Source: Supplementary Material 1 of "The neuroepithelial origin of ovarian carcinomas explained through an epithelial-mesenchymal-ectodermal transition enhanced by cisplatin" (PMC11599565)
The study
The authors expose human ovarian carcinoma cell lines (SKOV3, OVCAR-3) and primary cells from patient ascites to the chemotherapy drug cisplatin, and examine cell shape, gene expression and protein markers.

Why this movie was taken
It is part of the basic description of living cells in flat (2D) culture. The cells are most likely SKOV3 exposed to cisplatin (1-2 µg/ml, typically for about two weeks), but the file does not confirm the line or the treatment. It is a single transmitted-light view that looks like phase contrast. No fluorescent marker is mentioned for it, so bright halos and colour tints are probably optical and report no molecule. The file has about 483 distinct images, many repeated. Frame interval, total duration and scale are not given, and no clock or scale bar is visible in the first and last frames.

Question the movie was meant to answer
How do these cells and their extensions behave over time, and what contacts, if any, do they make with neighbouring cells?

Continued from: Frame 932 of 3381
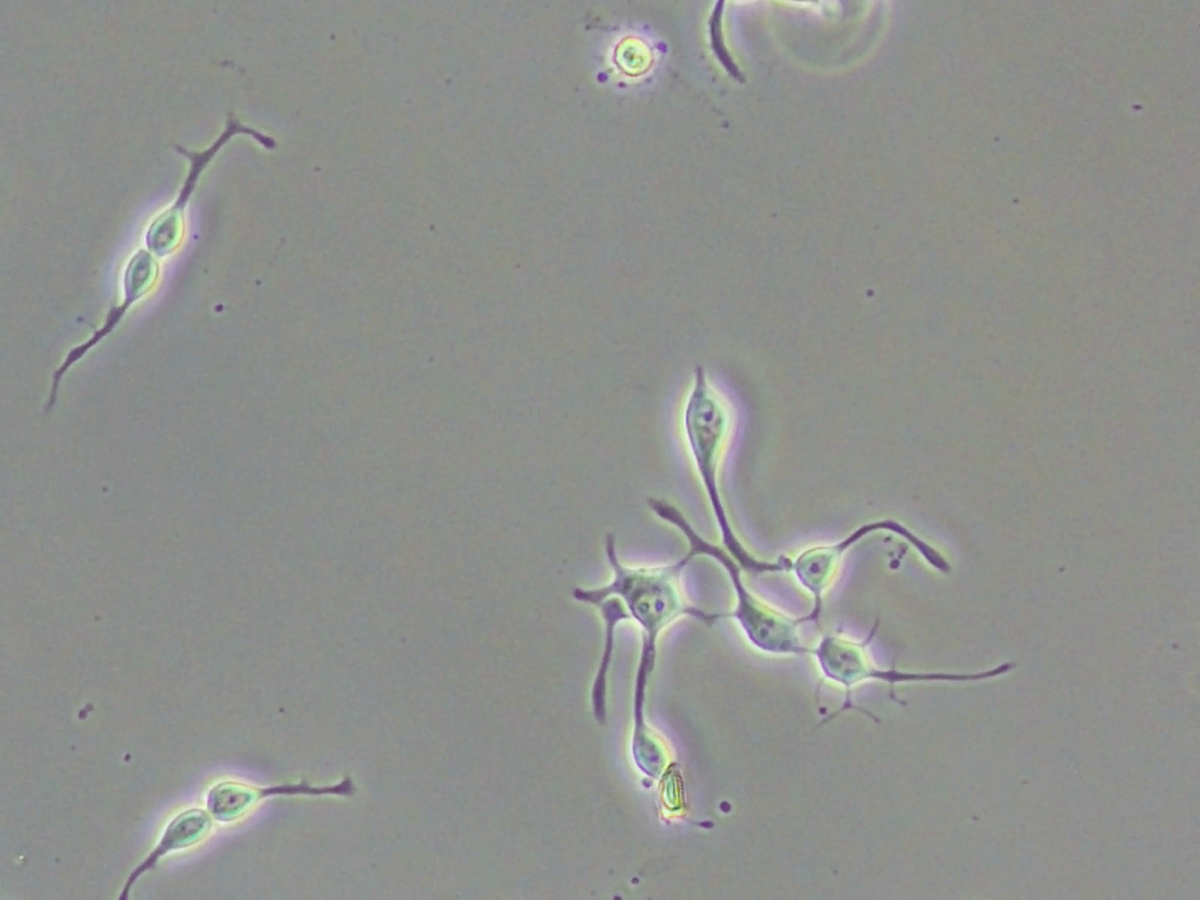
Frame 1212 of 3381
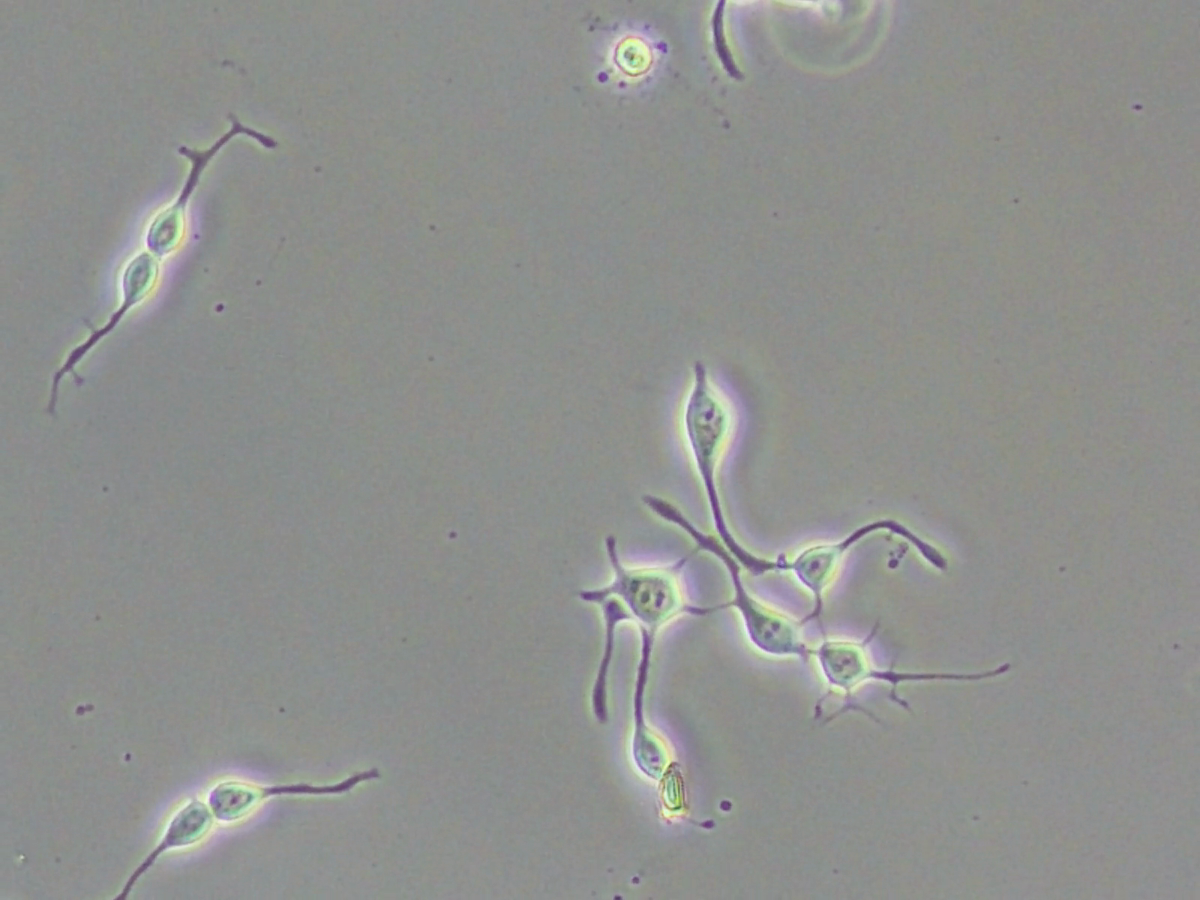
The strand between the large many-armed cell and the side branch of the central cell's long process persists, varying in thickness but not fading overall. The central process straightens for a while late in the interval, its bend at the branch point falling from nearly 20 degrees to about 5, yet the strand does not weaken at the same time. Straightening without loosening is not what release of a tense link predicts; swelling or flow of cytoplasm within the process could reshape it just as well. The large cell's lower bridge to that same neighbour also holds, so this pair of cells keeps two contacts while their thickness changes.

The daughter whose arm had stalled resumes outgrowth: its flared tip narrows and advances, mostly in the first half, then nearly stops. Its earlier flare was therefore a pause, probably while actin reorganised at the tip. The sisters remain together. In the older pair, the lower cell sprouts short side spikes, while the spiky cluster cell rearranges its own, so exploration continues locally without new lasting contacts.

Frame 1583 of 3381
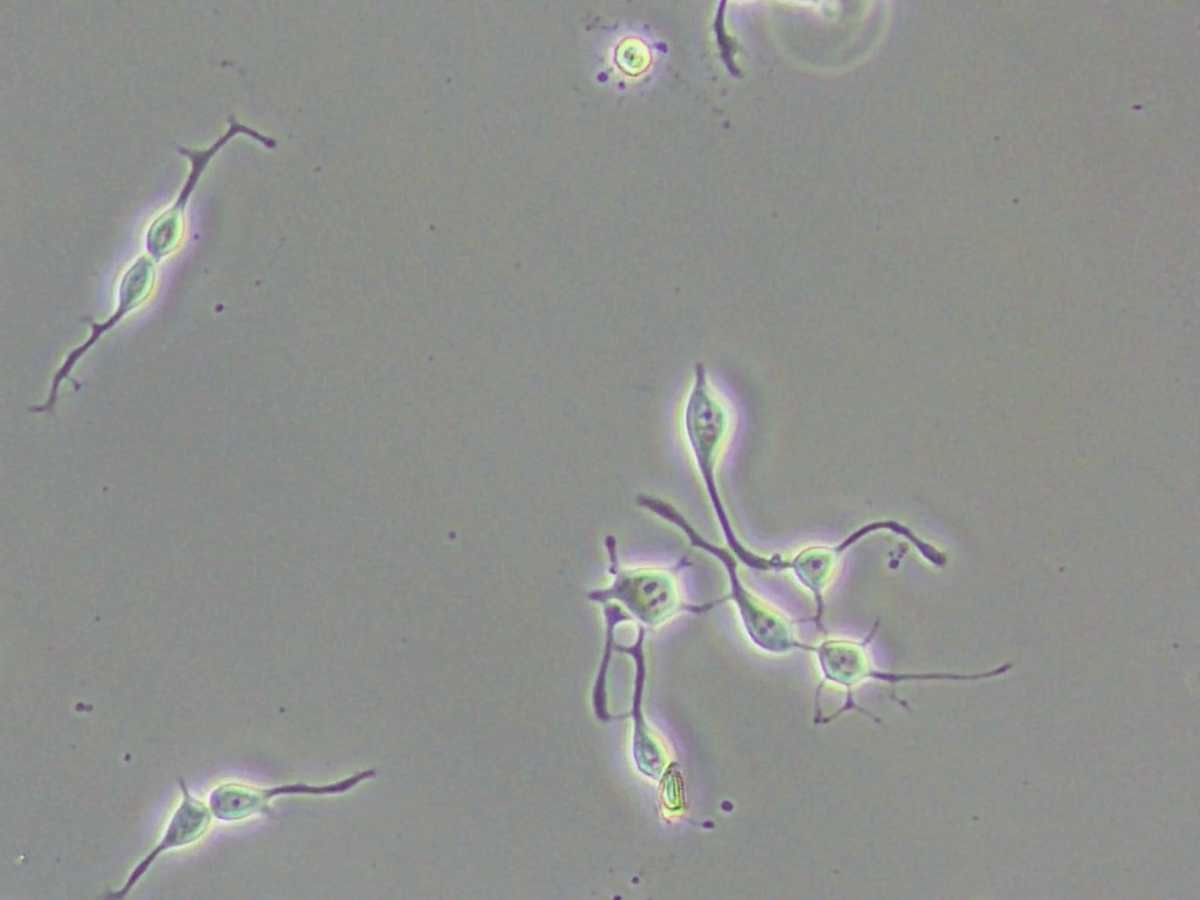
The cell below the large many-armed cell turns a hanging arm into a closed, ladder-like loop. In the second half of the interval, its upward process swells near its upper end and sprouts a side branch that reaches the hanging arm. At about the same time a short spike grows from the lower part of the same process toward the arm's foot, which bends to meet it, forming a fine cross-thread. Actin-driven protrusion probably made both links. The hanging arm looks at first like a limb of the large cell, but a bright edge separates it from that body while its upper end tapers toward the lower cell's process; it is probably a recurved part of the lower cell, so these would be self-contacts rather than new links between cells. Ownership is not certain without a membrane label. The large cell's lower bridge to the central cell remains, its far end only a fine thread.

The first daughter to extend an arm early sprouts a lasting spike beside its sister, becoming tripolar: the shared contact does not prevent protrusion nearby. The older pair's lower cell turns and extends its tip outward.

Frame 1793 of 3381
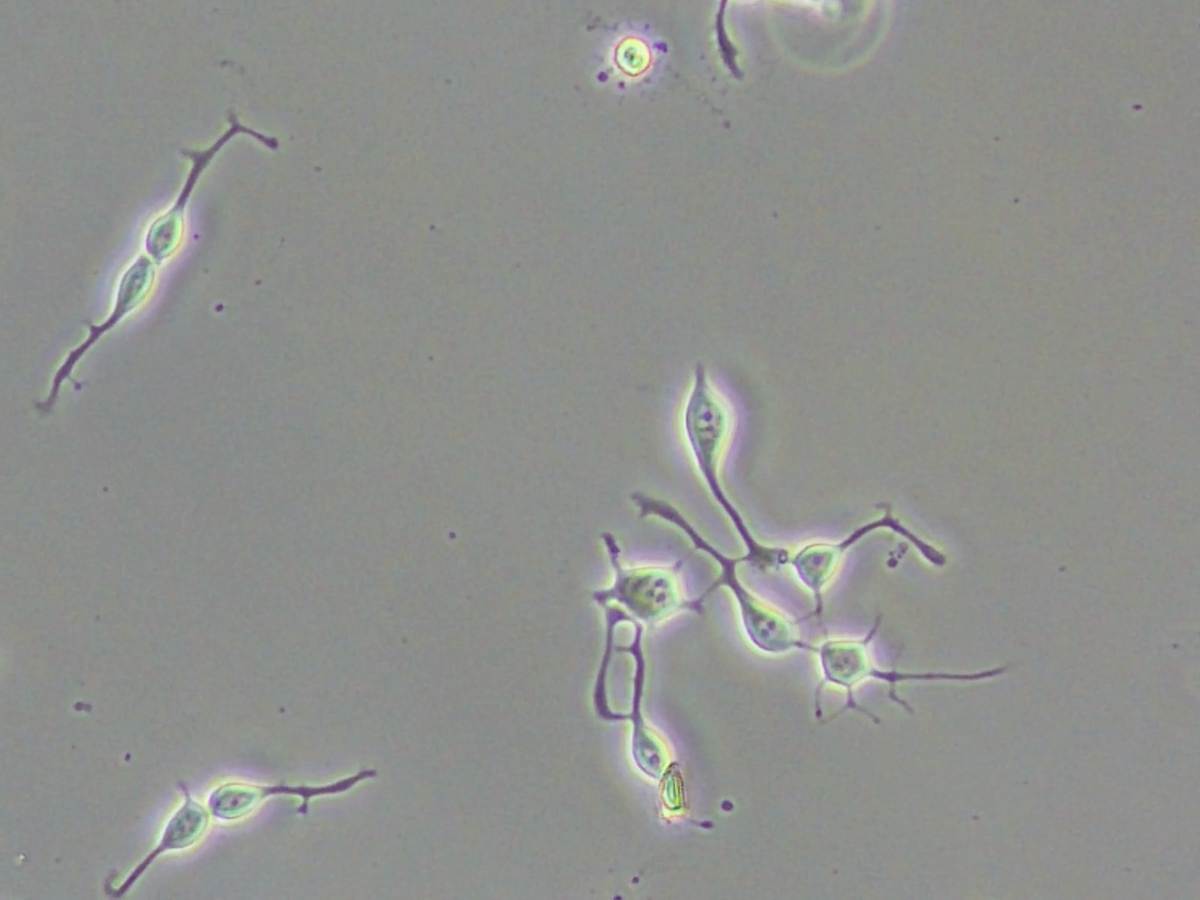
The central cell rearranges its contacts with two neighbours. A swelling appears in the lower part of its upward process after mid-interval and broadens toward both the large many-armed cell and the upper bipolar cell. As it slims, it leaves a strand to the large cell, now attached higher up the process and slightly more distinct than before but still thin, and a short link to the foot of the bipolar cell's process. That process loses its curve and runs straight to the widened foot, as if pulled taut, though spreading of the foot could also explain this. The position of the swelling makes the central cell the likelier source of both links.

The daughter with the open-space arm sends a swelling with a side spike along that arm. It arises at the shoulder of the body early on, slides outward continuously to mid-shaft within the first half of the interval, then stops there. In neurons, travelling actin waves produce similar moving swellings; that is a guess here, since flowing cytoplasm could look alike. Its sister's hooked tip retreats back into the field, and the older pair's lower tip also withdraws slightly. The ladder-like links persist, so some contacts endure while free tips keep extending and retracting.

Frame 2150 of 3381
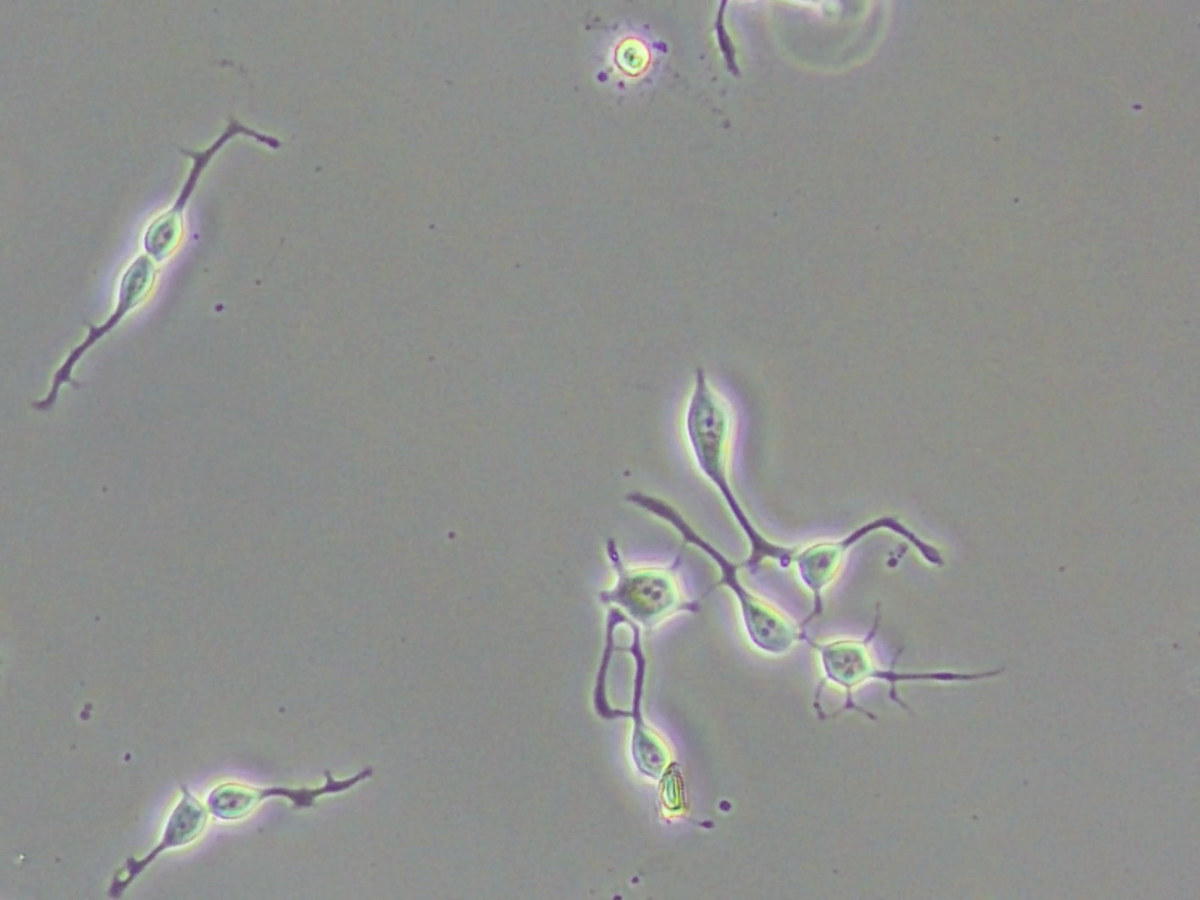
The three-armed cell beside the bipolar cell's foot shifts its attachment from two neighbours to one. At the start, its downward process sends fine threads to both the central cell's body and the spiky cell. Early in the interval the thread to the spiky cell disappears, while the process bends toward the central cell and thickens its existing link there. Release of one adhesion while actin and cytoplasm move into the other would explain this. The central cell's strand to the large many-armed cell slims a little without breaking, the bipolar cell's foot narrows while keeping its links, and the ladder-like gap persists, so neighbours rearrange individual contacts while the cluster holds together.

On the daughter's open-space arm, the mid-shaft spike shortens into a broad swelling and stays where it had stopped. Another spike rises farther out on the opposite side and also stays in place, so outward travel does not visibly continue and the second spike looks like a separate protrusion. The sister's tip broadens and encloses a small gap, probably by branching or local spreading. The spiky cell's long process thins at its tip and gains a swelling midway, probably as cytoplasm leaves the end. Bodies barely move, so remodelling stays mainly in the processes.

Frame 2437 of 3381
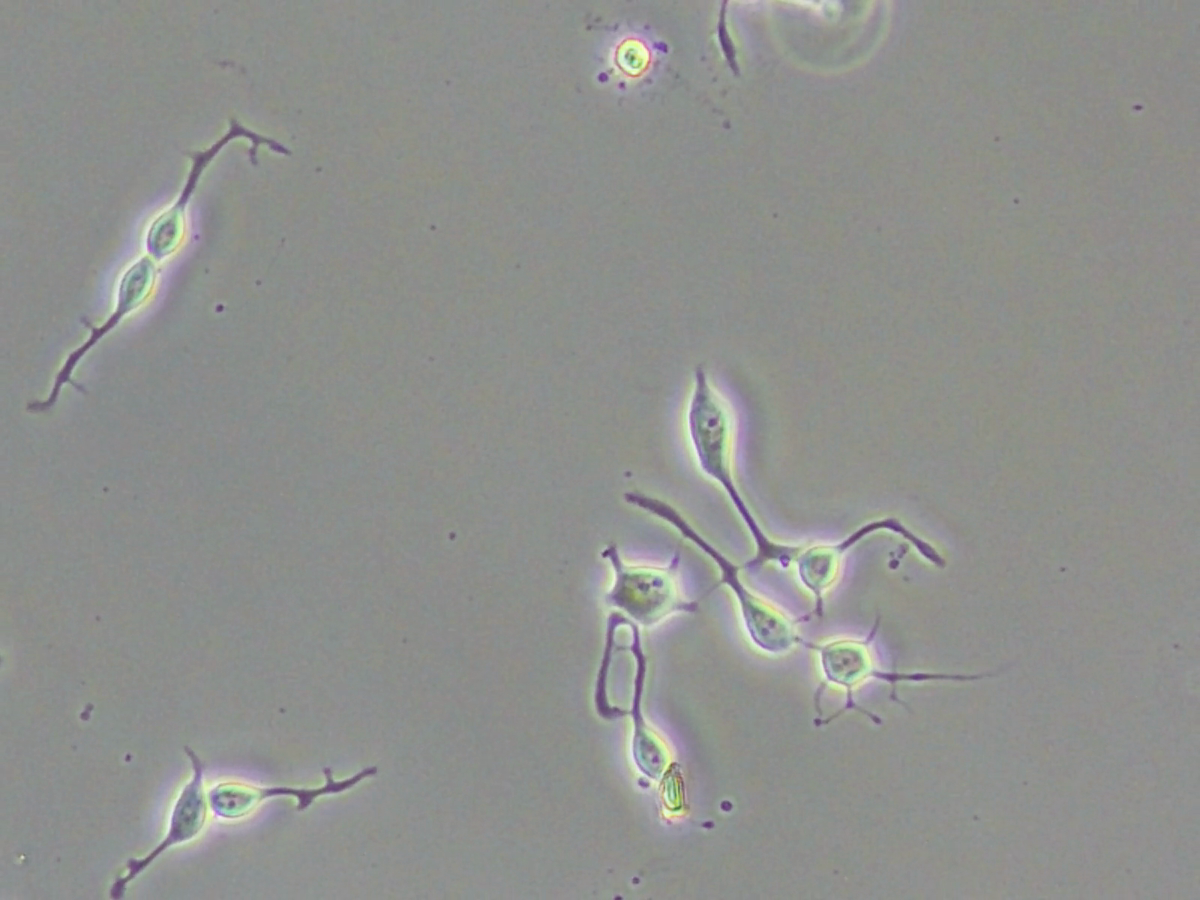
The first daughter to extend an arm turns its short spike into a true third process, so its tripolar shape is becoming established. The spike draws out past its sister, mostly late in the interval, while the body slims and lengthens along the same axis. Actin-driven outgrowth fed by cytoplasm from the body would explain this, and again it heads into open space, close to where the mother's short arm once lay. The contact between the sisters persists. The small gap enclosed by this daughter's lower tip fills in early and opens again near the end, so that tip is still branching and fusing.

In the older pair, the upper cell forks its hooked tip, adding a clear side branch near the end.

The cluster mostly keeps its links: the ladder-like gap and the thread from the central cell to the large cell both remain. However, the three-armed cell straightens its downward process and its touch on the central cell weakens. A short spike near the central cell still approaches its tip, but whether they meet is unclear. The spiky cell's long process fades toward its end while the swelling midway along it slides back toward the body, probably because cytoplasm is withdrawing.

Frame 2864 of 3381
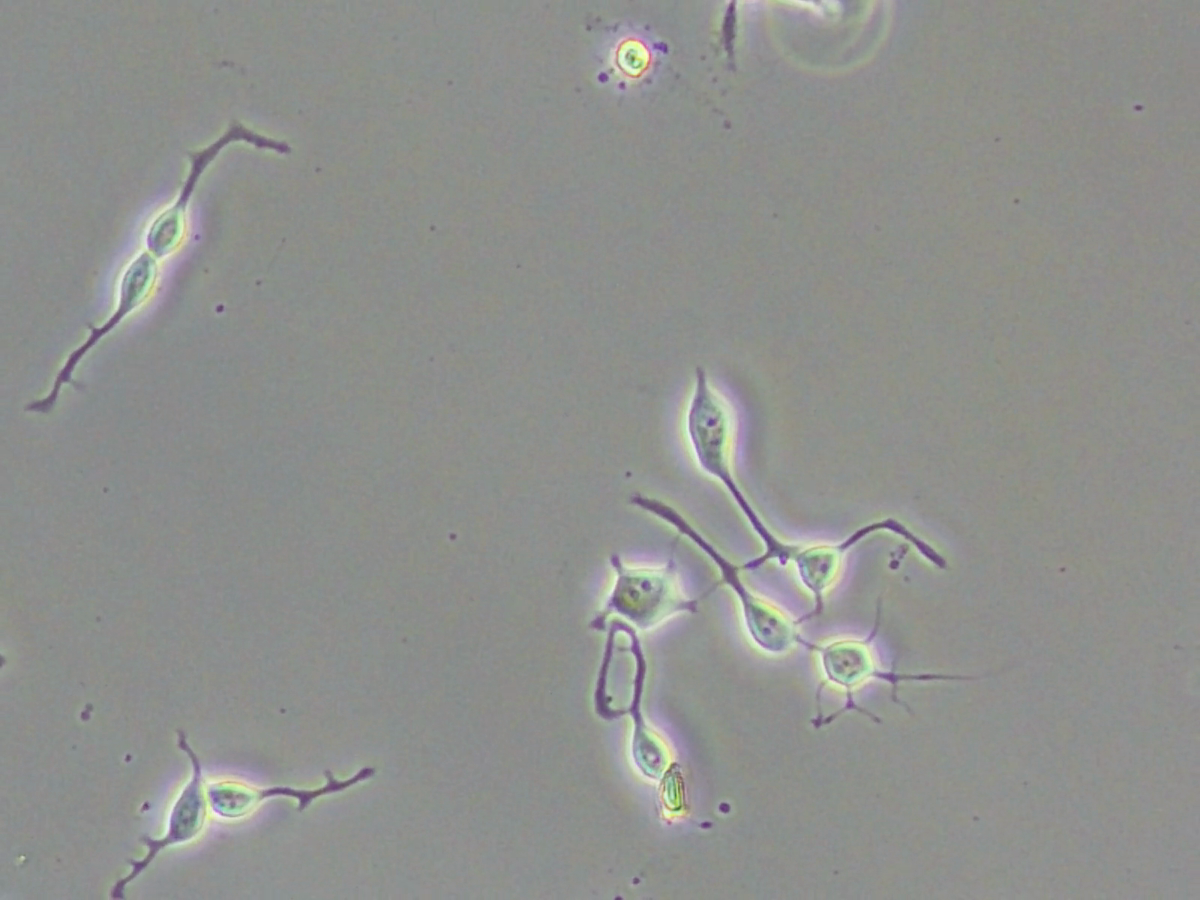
The cluster holds together by repositioning its contacts. The bipolar cell's foot draws toward the three-armed cell, straightening its shaft and stretching its link to the central process into a slimmer strand. Pull from the three-armed cell or local flow of cytoplasm could do this. The three-armed cell's downward process also bends back to the central cell early and stays there, so the contact that had weakened is restored.

The large many-armed cell shifts its protrusions: its upper spike shortens, and later a new one rises from the corner beside the ladder-like loop, probably through local actin assembly. That loop now arches almost continuously beneath the large cell with a bright edge between them, which strengthens the view that it belongs wholly to the cell below. The spiky cell's long process keeps losing its outer part, leaving only a faint trace that may be a retraction fibre.

The older pair's upper cell loses its new branch in the first half, so that fork was transient. The tripolar daughter instead lengthens its third process and adds spikes along its lower one, still beside its sister.

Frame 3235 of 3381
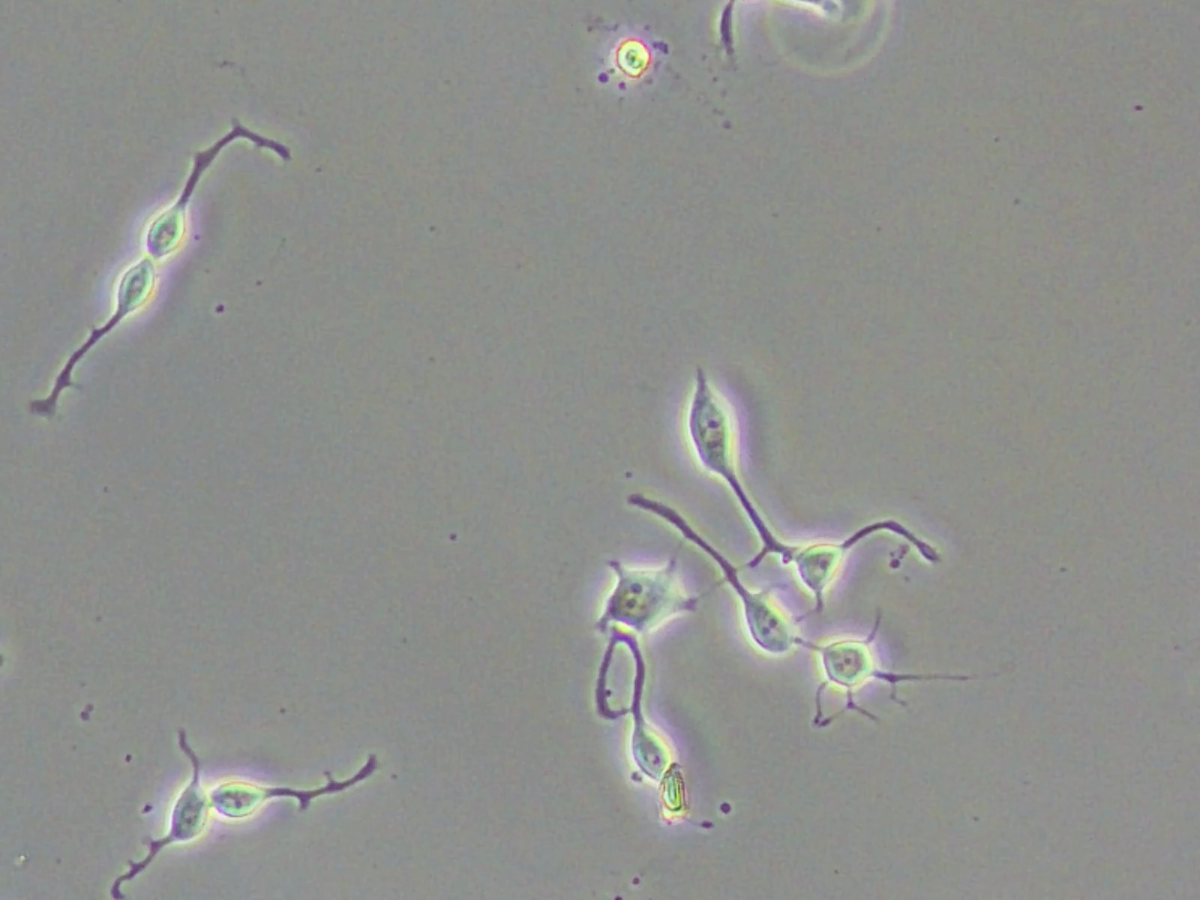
The central cell opens a new protrusion on its flank facing the three-armed cell. Late in the interval the smooth bright edge of its body breaks abruptly, and a faint branch extends from the gap, crossing most of the space toward the three-armed cell by the end. Its sudden start and low contrast suggest a thin actin-driven extension; whether it touches the neighbour cannot be resolved. The three-armed cell still reaches the central cell with its own downward process, but through a finer tip. The bipolar cell's foot thins its link to the central process until only a fine strand, at the limit of what can be seen, joins them. The shafts on either side do not visibly recoil, so this gives no evidence of tension.

The ladder-like loop simplifies: its upper cross-thread fades, leaving a smooth loop arching under the large cell, whose nearby corner draws in. This again fits a recurved process of the cell below.

The newer sisters remain joined by a narrower contact as the one with the open-space arm lengthens its body slightly. The older pair also stays together, so these probably inherited contacts outlast many exploratory ones.

